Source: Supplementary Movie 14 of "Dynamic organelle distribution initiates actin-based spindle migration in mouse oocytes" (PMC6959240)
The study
The authors ask how the meiosis-I spindle begins to move from the centre of the mouse oocyte towards its edge, and what the actin nucleator FMN2 and the mitochondria around the spindle do in it. They combine live imaging, a mathematical model and perturbations.

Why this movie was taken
It belongs to a set testing the model by altering mitochondrial dynamics. Most likely this oocyte was injected with siRNA against Drp1, a mitochondrial fission factor, giving a partial knockdown; the file has no descriptive caption, so the treatment is inferred from movie order and could be another of the set (for example the control siRNA). Green: mitochondria. Magenta: chromosomes. The spindle itself is not labelled. The white circle is not explained; it probably marks the oocyte outline. Single panel, confocal, 61 frames about 2 min apart; the printed clock (read as h:min) runs from 00:00 to 02:00. No scale bar; the paper gives an oocyte radius of about 35 µm.

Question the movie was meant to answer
How are mitochondria distributed over time in this oocyte, and does the position of the chromosomes change?

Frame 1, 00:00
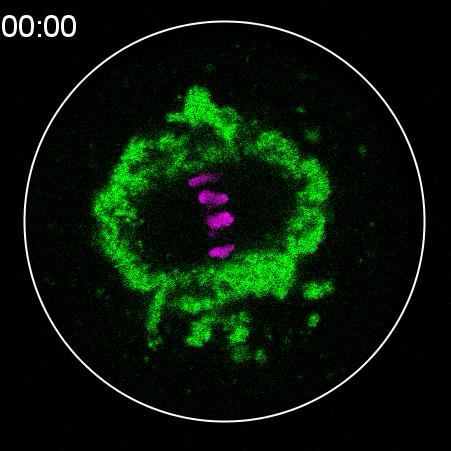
This mouse oocyte is in meiosis I, when homologous chromosomes line up on a barrel-shaped spindle that assembles near the cell centre. Other work shows that the spindle must then reach the cortex so that division expels a small polar body and the egg keeps most of its cytoplasm. That migration depends on actin, much of it nucleated by FMN2 around the spindle. Mitochondria crowd the same region, so their arrangement could affect whether actin-generated forces stay balanced or favour one direction. If this is the partial Drp1 knockdown, reduced fission should make mitochondria more fused or clumped, testing whether altered mitochondrial dynamics change the onset of migration.

At the start, the chromosomes are already aligned in a metaphase-like plate, seen as a row of separate bivalents within about 2 µm of the cell centre, so migration has not noticeably begun. The mitochondria enclose them in an almost complete ring and leave most of the outer cytoplasm sparse. The organelle-poor space inside is longest perpendicular to the plate, which probably marks the unlabelled spindle and its axis. The ring is already uneven: thick on one flank of the plate, with clumps and strands trailing outward. This clumping fits reduced fission, but oocyte mitochondria also cluster normally, so it cannot identify the treatment.

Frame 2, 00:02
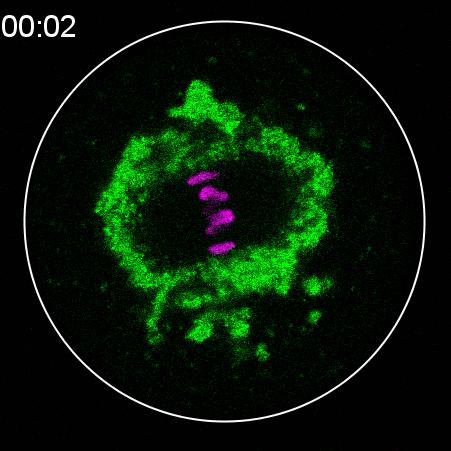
The spindle is still being held near the cell centre, and its migration has not visibly begun. The bivalents and the surrounding mitochondria moved together by about 0.7 µm, and even isolated mitochondria far out in the cytoplasm shifted by a similar amount in the same direction. Such a shared shift probably reflects slight drift of the whole oocyte, since the circle is fixed and may not follow the true cortex. The shift also runs along the metaphase plate, sideways to the inferred spindle axis, whereas mouse spindles usually migrate with one pole leading.

The mitochondria keep their large-scale pattern, with the thick flank, outer clump and trailing strand all persisting, so the clusters hold together over two minutes. The bivalents remain aligned. One now shows a longer tail, which could be a small tilt under spindle tension or a different part of it entering the optical section.

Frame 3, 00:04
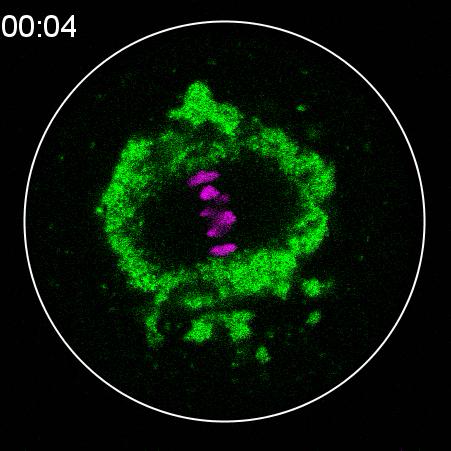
The spindle remains near the cell centre, with no sign yet of migration toward either inferred pole. The bivalents shift by only about 0.3 µm, mostly back along the plate, reversing part of the earlier shift, and the outer mitochondrial clump slips back by a similar amount. Small to-and-fro motion of the whole oocyte therefore explains this better than force acting on the spindle alone.

Within the plate, the tail of one bivalent fades while a faint piece appears beside its neighbour. These are probably bivalents tilting or moving slightly through the optical section as kinetochore microtubules pull on them. Homologues have not separated into two sets, so anaphase has not begun.

The mitochondria keep their ring and thick flank, but its edges are being remodelled: the trailing strand looks thinner and more broken near its junction with the ring, and the ring around one inferred spindle end looks more lobed. Cytoskeletal forces could be rearranging the clusters, although movement out of focus could look the same, so the thinning strand is not evidence of fission.

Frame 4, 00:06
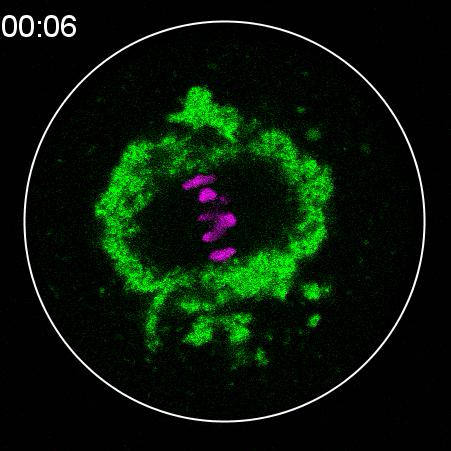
The spindle still shows no directed migration. Most bivalents move another 0.5 µm or so along the plate, but back the way they came, and the outer mitochondrial clump and isolated mitochondria on the opposite side return just as far. The oocyte is now within a few tenths of a micrometre of where it started, so the early shifts were a to-and-fro rocking of the whole cell and not a steady drift.

Within the plate, the outermost bivalent beside the thinner mitochondrial flank shifts slightly toward one inferred pole relative to its neighbours, by less than 1 µm. Unequal pulling by its kinetochore microtubules could do this, as could a small tilt of the bivalent. The others keep their order and spacing, so the oocyte remains in metaphase.

The mitochondrial ring keeps remodelling locally, bulging slightly outward at that same pole while the thick flank persists. The trailing strand now runs continuously into the ring, so its broken look at 00:04 was temporary, more likely from mitochondria rearranging or leaving focus than from lasting separation.

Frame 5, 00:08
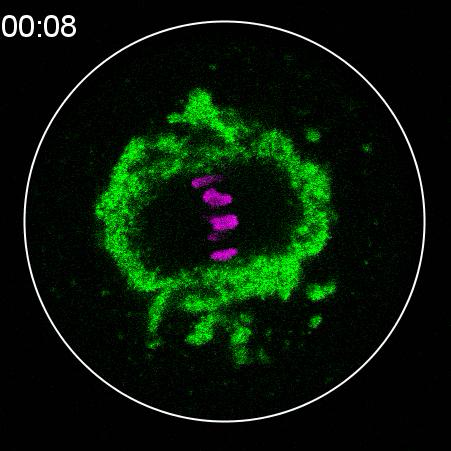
The spindle is still held near the cell centre. The rocking along the plate has almost stopped, with the isolated outer mitochondria and the bivalent nearest the thick flank each moving less than about 0.4 µm, so sustained migration has not begun.

Inside this steady spindle, individual bivalents keep adjusting. The outermost one beside the thinner flank moves a little under 1 µm along the inferred spindle axis, ending closer to the line of the plate. Kinetochore microtubules have probably rebalanced their pull on it, although one end also dims, so tilt or focus contributes. The central bivalents change from a branched group to a compact block with a faint piece beside it, most likely through similar tilting. No homologue sets have separated, so metaphase continues.

The mitochondrial ring and thick flank persist, while small clusters outside them reshape and one pair becomes elongated. The outer clump is now linked to the ring by a hazy bridge, which could be clustering or mitochondria entering focus, and does not demonstrate fusion.

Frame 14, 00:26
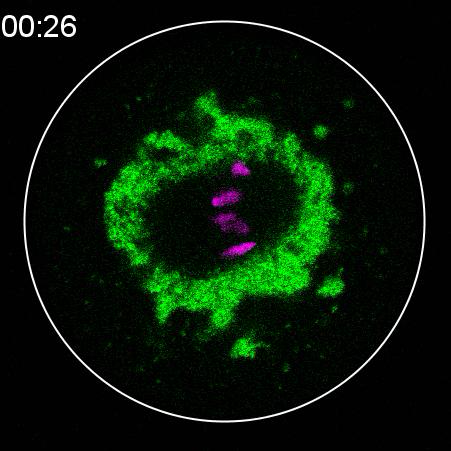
The spindle still has not migrated, though for the first time it has shifted toward one inferred pole. The central bivalents move about 1 to 1.5 µm that way, nearly all by 00:18, and isolated mitochondria in the outer cytoplasm, together with the oocyte's own faint outline, shift by a similar 1.2–1.4 µm. This is therefore probably drift of the whole oocyte again, not force on the spindle alone.

The mitochondrial wall at that pole has not kept pace, so the plate is no longer midway: it lies about 11 µm from this wall and 15–16 µm from the other, compared with about 14 µm each at 00:08. Mitochondria have probably closed in on that spindle end, or more bivalents on that side have come into focus.

The plate is reorganised but has not entered anaphase. The bivalent beside the thick flank tilts more and moves about 1.5 µm farther than its neighbours, perhaps from slight spindle rotation or unequal kinetochore pulling. At the other end, the elongated bivalent has been replaced by a compact one nearer the mitochondria. This may be a different bivalent entering the section, so its path cannot be traced.

The ring has also consolidated: the thick flank has merged with clusters outside it, the trailing strand has shortened to a stub, and the thinner flank looks denser. Cytoskeletal gathering could explain this, but it does not show fusion.

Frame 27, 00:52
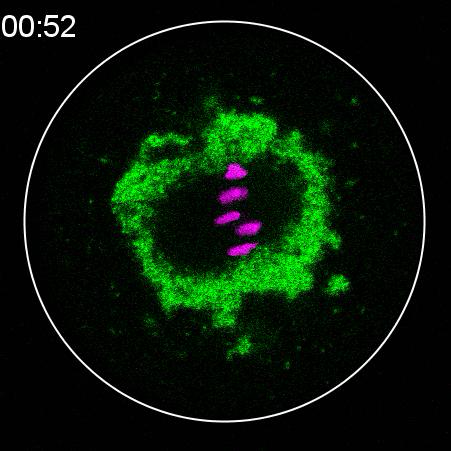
The spindle is still held near the cell centre. After 52 minutes the plate has moved less than 1 µm net since 00:26, no more than the nearest outer mitochondrial clump, so there is still no evidence of sustained migration.

Metaphase continues: the faint central material now appears as two distinct bivalents, probably because they lie better in focus, giving five compact bodies along the plate. Two neighbours have become more staggered since 00:44, reaching roughly 3.5 µm apart along the inferred spindle axis. Unequal kinetochore pulling or tilt could cause this, but the others remain aligned, so this is not anaphase.

The mitochondria have redistributed while still enclosing the spindle. The formerly thinner flank has become a dense cap against the outermost bivalent, while the wall at one inferred pole has thinned and a gap beside it has closed. Mitochondria probably shifted along the ring, though some may have entered focus. Such rearrangement without displacement suggests that forces on the spindle remain nearly balanced, or too weak to move it.

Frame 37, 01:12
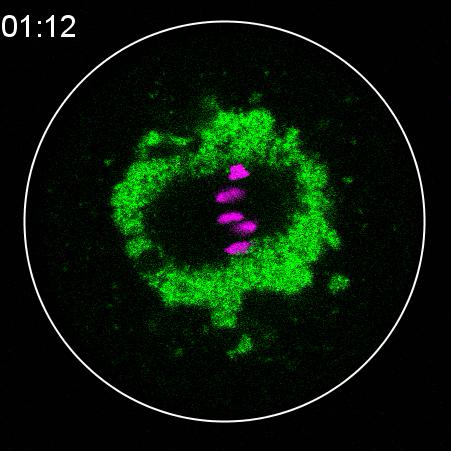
The mitochondrial ring is becoming more uneven without the spindle migrating. Over 20 minutes the bivalents move less than about 1 µm, some toward one inferred pole and some toward the other. That looks like individual kinetochore adjustment, not displacement of the spindle. The staggered pair has drawn closer along the inferred axis, from about 3.6 to 2.6 µm, but their separation fluctuates. All five bodies stay in order, so metaphase continues.

The ring's wall near one inferred pole has broken, leaving an isolated clump between organelle-poor gaps. The gap beside the thick flank appeared by about 01:06 and has persisted. On the opposite side, mitochondria have thickened inward beside the plate. Local redistribution or movement out of focus could explain this; fission cannot be judged here.

In the study's model, growing actin pushes against mitochondria, generating a counterforce on the spindle. An uneven ring could favour one direction, but any bias here has not yet produced net movement.

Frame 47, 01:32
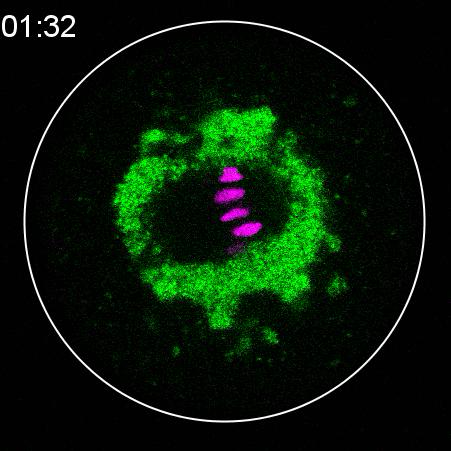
The spindle is still held near the cell centre, but mitochondria are closing in on one end of it. The organelle-poor space has shortened by about 2 to 3 µm, to roughly 25 µm, mainly because the wall at the pole opposite the broken side has come inward, and the plate now lies about 9 µm from that wall and 15 µm from the other. Mitochondria could have been drawn in there, or the spindle could be tipping slightly out of the section.

The plate is adjusting internally without migrating. The bivalent against the dense mitochondrial cap moves a little over 1 µm toward the pole where the ring had broken, while two others shift less than 1 µm the opposite way. Unequal kinetochore pulling or bivalent tilting probably explains this. The outermost bivalent beside the thick flank has faded almost completely, but its brightness rises and falls, so it is probably moving through focus. The bivalents have not split into two sets, so metaphase continues.

Mitochondria have partly resealed the broken wall: the isolated clump now joins its neighbours, although the gap next to the thick flank persists. The cap stays dense, but its links to both side walls have thinned. The ring's lasting unevenness has not visibly moved the spindle, so any bias in force is probably weak or balanced.

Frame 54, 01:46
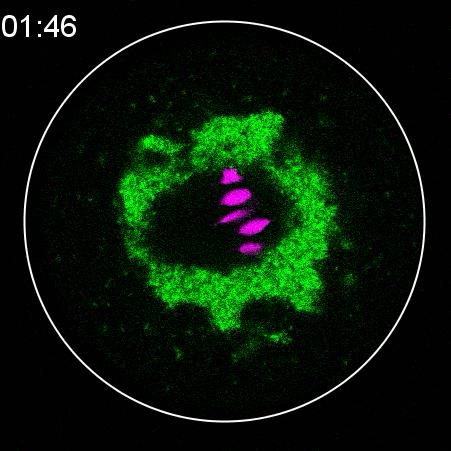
The spindle has started to shift toward the pole opposite the formerly broken wall, though it remains near the cell centre. Three of the five bivalents move roughly 1 to 2.5 µm that way, mostly after 01:40. The thick flank, the wall at that pole and clusters outside it move 1 to 2 µm with them, whereas the wall on the other side moves only about 0.5 µm and the small mitochondria beyond it hardly at all. The oocyte's faint outline moves little on the trailing side. Because the two halves of the cell do not move alike, simple drift of the whole oocyte does not explain this. A slight roll of the oocyte could, as could a weak directed force on the spindle, and one optical section cannot separate them.

Metaphase continues with uneven adjustment along the plate. The bivalent against the cap and the central one keep their positions, so the shift is not uniform. The central one has become thinner and more drawn out along the inferred spindle axis, probably from kinetochore tension or tilt. The bivalent beside the thick flank has brightened again, supporting movement through focus. Homologues have not formed two sets.

The gap beside the thick flank has now closed, leaving the wall there thin but continuous. This resealing, by redistribution or entry into focus, shows that even longer-lived gaps in the ring can be temporary.

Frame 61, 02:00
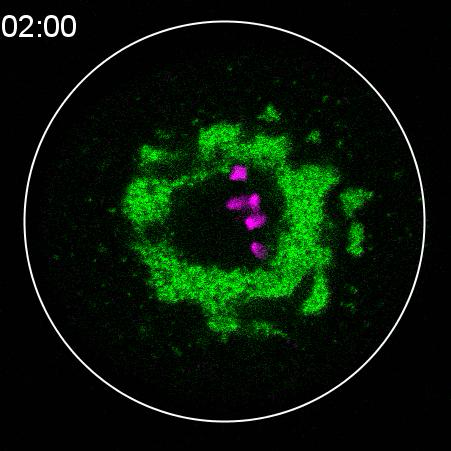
The whole oocyte has probably rolled or flattened, and clear spindle migration has not begun. Its faint outline, nearly round until about 01:44, has become oval: it narrows by about 5 µm along the line of the plate, mostly on the cap side, while hardly changing along the inferred spindle axis. The mitochondrial pattern changes with it, so the section probably now passes through a different part of the cell.

The bivalents move with this reorientation. By 01:54 the two outermost had shifted about 1.5 µm toward the pole opposite the formerly broken wall, then held still; small mitochondria on that side moved about 1.2 µm, those on the other side hardly at all. The organelle-poor space also shortened along the inferred axis, from about 25 to 21–22 µm, and several bivalents look rounder, as expected if the spindle axis tipped out of the section. The thin central bivalent faded, and a second lobe brightened beside its neighbour; no two homologue sets have formed, so metaphase continues.

The mitochondrial cap has thinned into two lobes, the wall opposite the formerly broken side is denser, and the other has nearly reopened. Detached clusters could have split off, but entering the section is more likely.

After two hours the plate lies almost 5 µm from the circle's centre, versus under 2 µm at the start. Roughly 3 µm of oocyte drift along the axis contributed to its travel, and the spindle remains far from the cortex.

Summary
In meiosis I, the mouse oocyte must move its spindle from the cell centre to the cortex to expel a small polar body. FMN2-nucleated actin drives this, and in the study's model surrounding mitochondria help set whether forces stay balanced. Here the bivalents remained in metaphase for two hours, shifting singly by 1–3 µm, probably through kinetochore pulling and tilting, without homologues separating.

Mitochondria enclosed the inferred spindle throughout. By 00:26 they had drawn outlying clusters into the ring, then they formed a dense cap (00:52), opened a wall (01:12) and largely resealed it (01:32–01:46). The space they enclose shortened gradually, from about 30 to 22 µm, without narrowing much.

The plate shifted toward one inferred pole, about 2–3 µm by 00:26, paused until about 01:40, then moved about 2 µm more by 01:54. The first step mostly matched drift of outer mitochondria and of the oocyte's faint outline. The second was shared only by the leading side of the cell and ran into a change of the whole oocyte's outline from round to oval, so the cell probably rolled or flattened. No movement to the cortex followed.

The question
The movie answers this partly. Mitochondria form a persistent but uneven perinuclear-like ring around the chromosomes, changing locally (00:00, 00:26, 01:32, 02:00).

The chromosomes do change position. Because the plate crossed the cell centre, its net shift along the inferred axis is about 5–6 µm, more than the change in distance from the circle's centre (about 2 to 5 µm) suggests. But the oocyte itself drifted about 3 µm the same way, leaving only 2.5–3 µm relative to its own outline. The plate still lies some 30 µm from the circle. In another oocyte of the same series, with looser mitochondrial clumps, the plate went from about 2 to 13 µm off-centre in two hours, so this one did not migrate comparably. A third with a compact ring also kept its plate within 2 µm of the centre.

Whether the remainder is early migration is unresolved: roll of the oocyte, spindle tilt and bivalents changing focus all contribute, and neither spindle nor cortex is labelled. The treatments of all these oocytes are inferred, so the movie cannot show an effect of Drp1. Drp1 loss does aggregate mitochondria in mouse zygotes [PMC12339001], but mitochondria also cluster in untreated meiosis-I oocytes [PMC11484396].

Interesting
First, the organelle-poor space became lopsided. The plate began midway between the polar walls, about 14 µm from each; it was 11 and 16 µm by 00:26, 9 and 15 by 01:32, and 6 and 14 by 02:00. The spindle may be pressing toward that wall, mitochondria may be closing in on it, or the spindle may be tilting. The asymmetry is clear and built up gradually, so the late roll cannot explain all of it; tubulin-labelled 3D imaging would distinguish the causes.

Second, gaps in the mitochondrial ring repeatedly closed, and both polar walls moved inward once oocyte drift is removed: about 5 µm on the side the plate approached and about 3 µm behind it. Cytoskeletal forces may actively hold mitochondria against the spindle. I am moderately sure of the inward movement, less of the resealing, given focus changes. Photoactivating mitochondria in one wall, with and without actin or dynein inhibition, would test it.

Third, bivalents stayed staggered by up to 3.5 µm without anaphase. This could reflect unstable kinetochore attachments or ordinary metaphase adjustment. Acute Drp1 loss has been reported to weaken the spindle checkpoint and cause premature segregation [PMC9747930]; none is seen here, although two hours of one oocyte is weak evidence. Confidence is low because few bivalents are in section; kinetochore tracking with a checkpoint reporter would help.

